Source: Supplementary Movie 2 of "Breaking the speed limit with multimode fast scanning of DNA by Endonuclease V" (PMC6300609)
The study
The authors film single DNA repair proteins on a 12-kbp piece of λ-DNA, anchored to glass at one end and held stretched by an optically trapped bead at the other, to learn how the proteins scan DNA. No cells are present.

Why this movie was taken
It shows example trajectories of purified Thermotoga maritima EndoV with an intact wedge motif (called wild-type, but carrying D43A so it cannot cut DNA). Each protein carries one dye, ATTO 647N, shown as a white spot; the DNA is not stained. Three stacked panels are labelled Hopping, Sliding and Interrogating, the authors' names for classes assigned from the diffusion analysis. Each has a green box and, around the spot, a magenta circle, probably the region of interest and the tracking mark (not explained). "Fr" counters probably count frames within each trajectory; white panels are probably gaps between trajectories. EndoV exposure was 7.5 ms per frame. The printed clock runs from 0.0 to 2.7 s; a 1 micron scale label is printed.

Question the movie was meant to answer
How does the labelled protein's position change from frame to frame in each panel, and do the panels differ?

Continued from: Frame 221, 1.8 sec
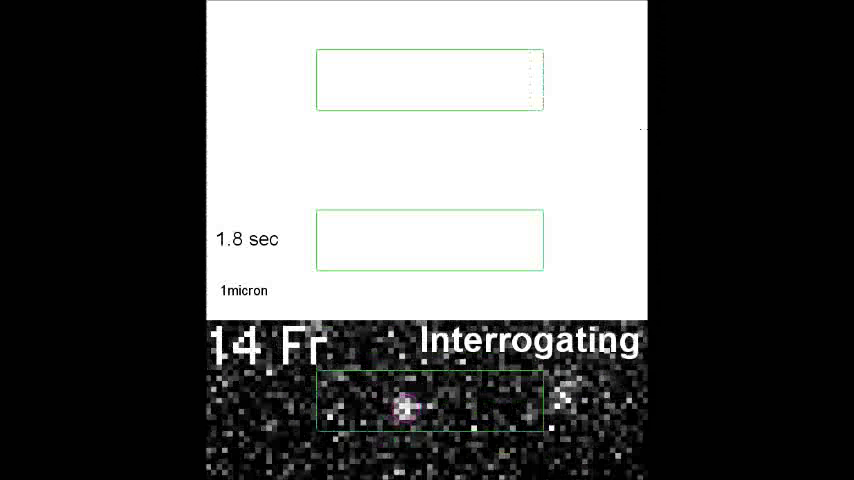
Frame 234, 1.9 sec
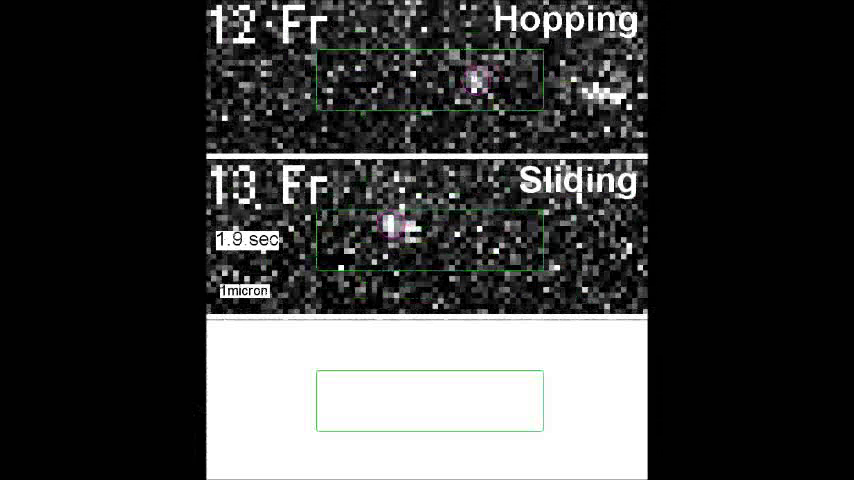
The interrogating EndoV stays held while a hopper and a slider both travel along the DNA, and again it is lasting restraint that sets it apart. From frame 14 to 26, about 90 ms, it stays within about 0.15 circle width before the panel blanks. A second marked spot at frame 20, over a width away and about half a width off its line, is gone by frame 24. It is probably another EndoV or a small clump passing, and it does not visibly dislodge the held molecule.

The hopper first moves back about 0.6 width by frame 3, then reverses and gains about 1.9 widths by frame 10, roughly 50 ms, before slowing. The reversal fits an undirected search; loosened contact could explain the long run, as could random steps.

The slider creeps about half a width by frame 9, then moves about 0.8 width by frame 12. Its further shift by frame 13 is uncertain because light now lies beside the circle as well: EndoV may have moved during the exposure, or a second molecule may overlap it.

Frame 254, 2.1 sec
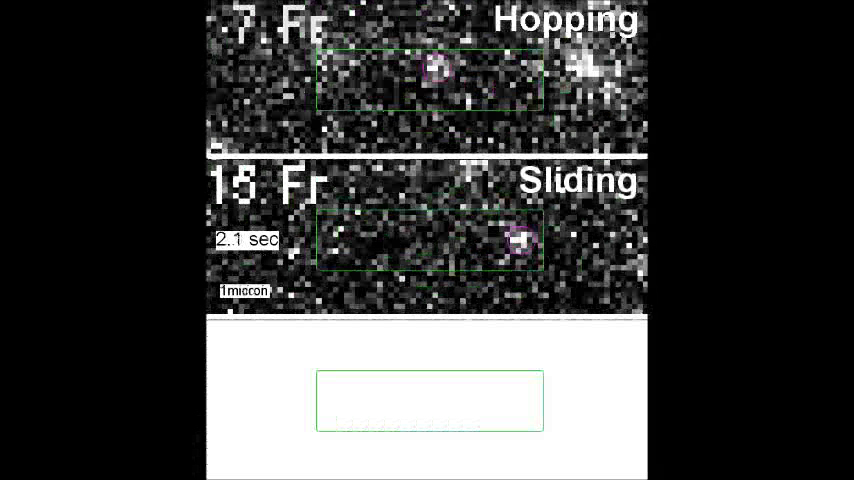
The interrogating EndoV is held while the hopper and slider both travel, at different rates, as expected if tighter contact with DNA adds friction. A new interrogating molecule stays within about 0.15 circle width from frame 8 to 20, roughly 90 ms, before its panel blanks.

One hopper covers about two widths between frames 2 and 6, roughly 30 ms, then only about 0.4 more by frame 9. The next covers about 1.5 widths within six frames, about 45 ms, with a small step back between frames 4 and 6. Both start with a run and then stall, as loosened and renewed contact could give, though random steps could too. The slider covers a similar distance from frame 2 to 15, about twice as long, mostly in small steps. At its frame 12 it looks dim, spread and unmarked, then reappears farther along by frame 14. Rapid motion within one exposure, perhaps with loosened contact, could smear it, but so could dye flicker or focus.

The second mark near the newest hopper at frame 6 encloses little light, so it may be noise rather than another EndoV.

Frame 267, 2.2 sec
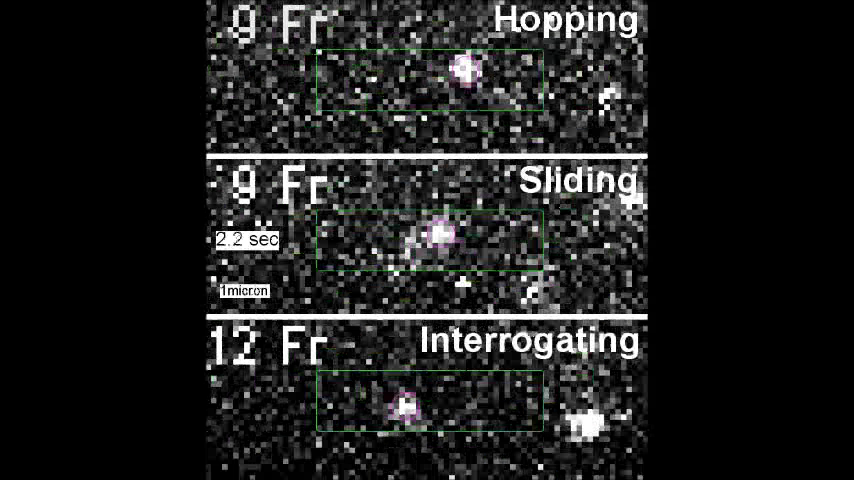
The interrogating EndoV stays held while the hopper and slider travel, but the latter two differ only modestly. A new interrogating molecule stays within about 0.2 circle width from frame 3 to 12, roughly 70 ms, consistent with tight contact or a favoured site. A large signal crosses beside it, well off the DNA line, shifting by over a width within about two frames, and is probably a drifting protein clump. The bright signal that stays outside the box lies at the bead end of the DNA, so it is probably the bead or protein on it; neither visibly disturbs the held molecule.

The previous hopper and slider each shift over half a width within two frames before their trajectories end. The new hopper covers about 1.2 widths one way from frame 3 to 9, then almost stops in the last two frames. The new slider moves only about 0.3 width by frame 5, then about 0.9 width by frame 9, over half of it in the last frame. Closer contact could delay the slider, but so could chance. Diffuse light beside it at frame 9, off its line, may be a passing EndoV.

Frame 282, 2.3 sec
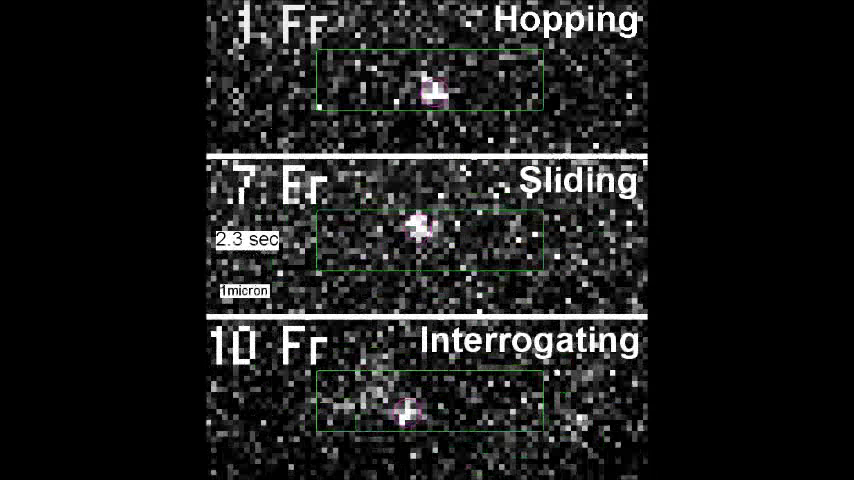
The hopper first lags the slider, then overtakes it, while the interrogating EndoV stays held, so lasting restraint remains the clearest difference. The hopper advances about 0.8 circle width from frame 4 to 8, then about 0.6 more by frame 10, some 15 ms. The new slider covers about one width one way from frame 1 to 7, roughly 45 ms, over half of it by frame 3. Overlap like this is expected when few random steps are compared. The previous slider drifts on about 0.5 width in the same direction by frame 12, then barely moves by frame 15. Two other marked spots at frame 12, one near its line, are gone by frame 15, probably other EndoV touching briefly, though overlap makes identities uncertain.

The new interrogating molecule stays within about 0.2 width from frame 2 to 10. It lies almost where its predecessor was, so the two tracks may be one bound EndoV. The light at the bead end, which was bright beside its predecessor, is faint by that molecule's frame 15; bleaching, release from the bead or focus could explain it.

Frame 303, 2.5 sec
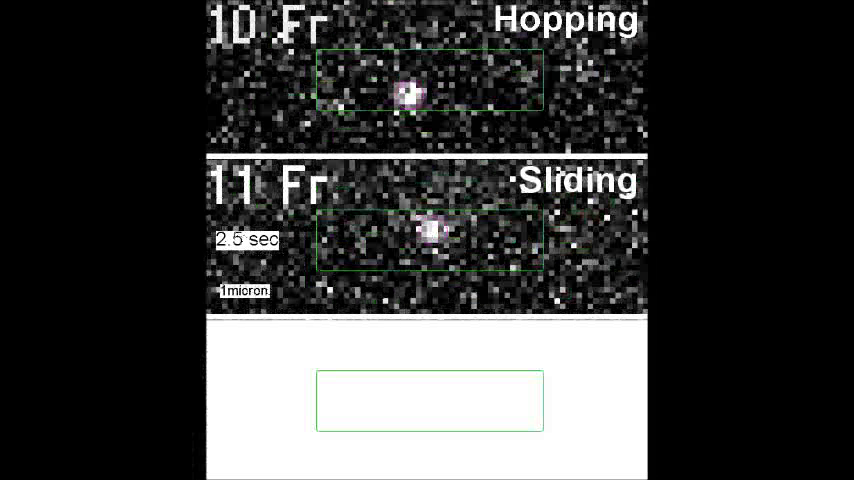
The hopping EndoV makes the longest one-way run I have described, about 2.6 circle widths from frame 1 to 10, roughly 70 ms. It first advances gradually, then gains almost one width between frames 7 and 8, a jump that brief loss of close contact could allow, although fast sliding is not excluded. Signal outside its box stays in place from frame 6 to 8 before fading, so field drift does not explain the advance. Its predecessor had moved about 1.4 widths the opposite way, which suits undirected thermal motion.

A new slider shifts about 0.8 width by frame 5, nearly stops through frame 9, then moves back about half a width by frame 11. Closer contact may have held it temporarily, or steps may have cancelled.

Another interrogating molecule stays within about 0.2 width from frame 3 to 14, roughly 80 ms, dimming at times without leaving. It again lies almost where its predecessor was, so a favoured site, or one bound EndoV split into several tracks, remains plausible.

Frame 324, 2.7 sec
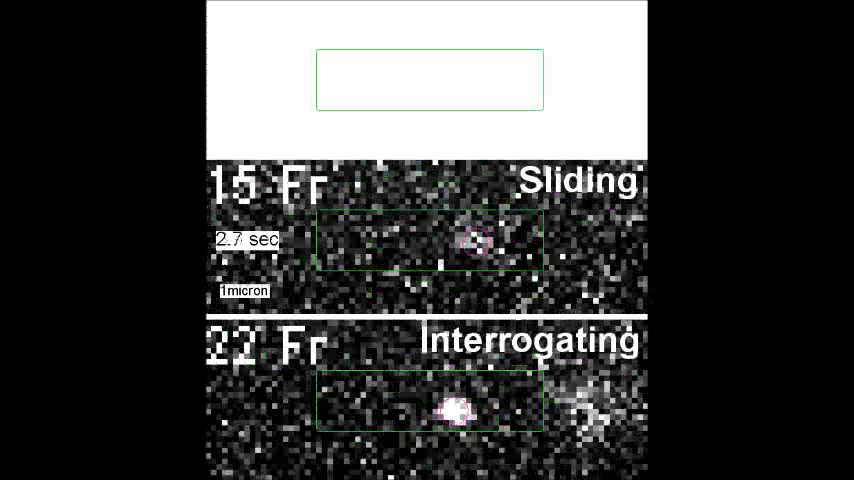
The interrogating EndoV is held while the hopper travels out, back and out again, fitting tighter contact, or a favoured site, against a looser undirected search. The new interrogating molecule stays within about 0.2 circle width from frame 9 to 22, roughly 0.1 s.

A new hopper advances about 1.6 widths from frame 3 to 6, roughly 22 ms, barely shifts at frames 7 and 8, is faint and unmarked at frame 10, then lies over one width back along the DNA by frame 13. Loosened contact or dye flicker could explain the dim frame. It turns again after frame 14 and regains about one width by frame 18, where its trajectory ends.

The new slider moves about half a width by frame 3, dims at frame 4 while another spot over two widths away is marked instead, then stays within about 0.3 width through frame 9. It becomes dim and spread, and the light marked from frame 11 lies about a third of a width off its earlier line, so DNA motion, localisation error or another EndoV may explain part of this shift.

Across the movie so far, lasting restraint sets interrogation apart. Hoppers often range further than sliders, but short tracks overlap, and neither loss of contact nor wedge insertion is visible.

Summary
EndoV must find rare damaged bases by thermal motion along DNA, and the movie shows single molecules doing so with different degrees of restraint. Over six frames, about 45 ms, hopping molecules typically move about 1.2 circle widths, sliding ones 0.55 and interrogating ones 0.1 (root mean square over all clips; the film runs on to 4.9 s). Hoppers move unevenly, with near-stops, bursts and reversals, covering about 1.8 widths at 1.8 s and 2.6 at 2.5 s. Sliders usually range less in the same time, but pause, reverse, occasionally jump over half a width in one exposure (0.3 s) and sometimes outrun a hopper (1.2 s). Interrogating molecules mostly stay within 0.1 to 0.25 width; shifts of almost half a width (0.7 and 1.5 s) appear in single frames. Tighter DNA contact would explain this order through greater friction, but neither contact nor wedge insertion is visible.

Several interrogating clips share positions. The six before 1.5 s occupy only three sites, and the six from about 1.5 to 2.5 s share one, so the clips are not clearly independent molecules.

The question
The panels do differ. A hopper's displacement keeps growing with time, and a slider's grows as a plain random walk would. An interrogating molecule's does not grow at all: it is the same after one frame as after six and about equal to the jitter across the DNA line, so what moves is mostly measurement error. Hopping and sliding overlap in single short tracks (0.4, 1.2, 2.3 s) but separate on average. In later work with this assay the same group describes EndoV scanning as two modes differing over tenfold in diffusion rate (PMC8282808), which fits a held class against mobile ones. The tracks are short, selected and already classified, so they illustrate the classes but cannot establish three mechanisms or show that hoppers leave the DNA.

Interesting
First, held molecules recur at a few sites. After 2.7 s two neighbouring positions again alternate while clip length falls steadily, so clips appear sorted by length within recordings rather than played in time order, and a successor need not be later. Within a recording the sites lie along one line, as on DNA, which makes random sticking to glass less likely. One EndoV split into several clips, or separate molecules choosing one sequence, could explain it. Check the uncut recordings, move the bead, and place inosine at a known site.

Second, hoppers' consecutive steps go the same way more often than a random walk predicts, whereas sliders' do not. Hopping alone should not give persistence; selecting stretches for large displacement would. Clip ends may then be cuts, not unbinding. Run the same classifier on simulated single-mode diffusion, vary salt, and compare a wedge mutant.

Third, light recurs beyond one end of the DNA in all panels, and at the same place in the companion movie with other proteins, so it probably marks the trapped bead. Other spots beside sliders near the DNA line (1.0 s) might be a second EndoV on the same DNA; confidence is low, and two-colour labelling would test it.

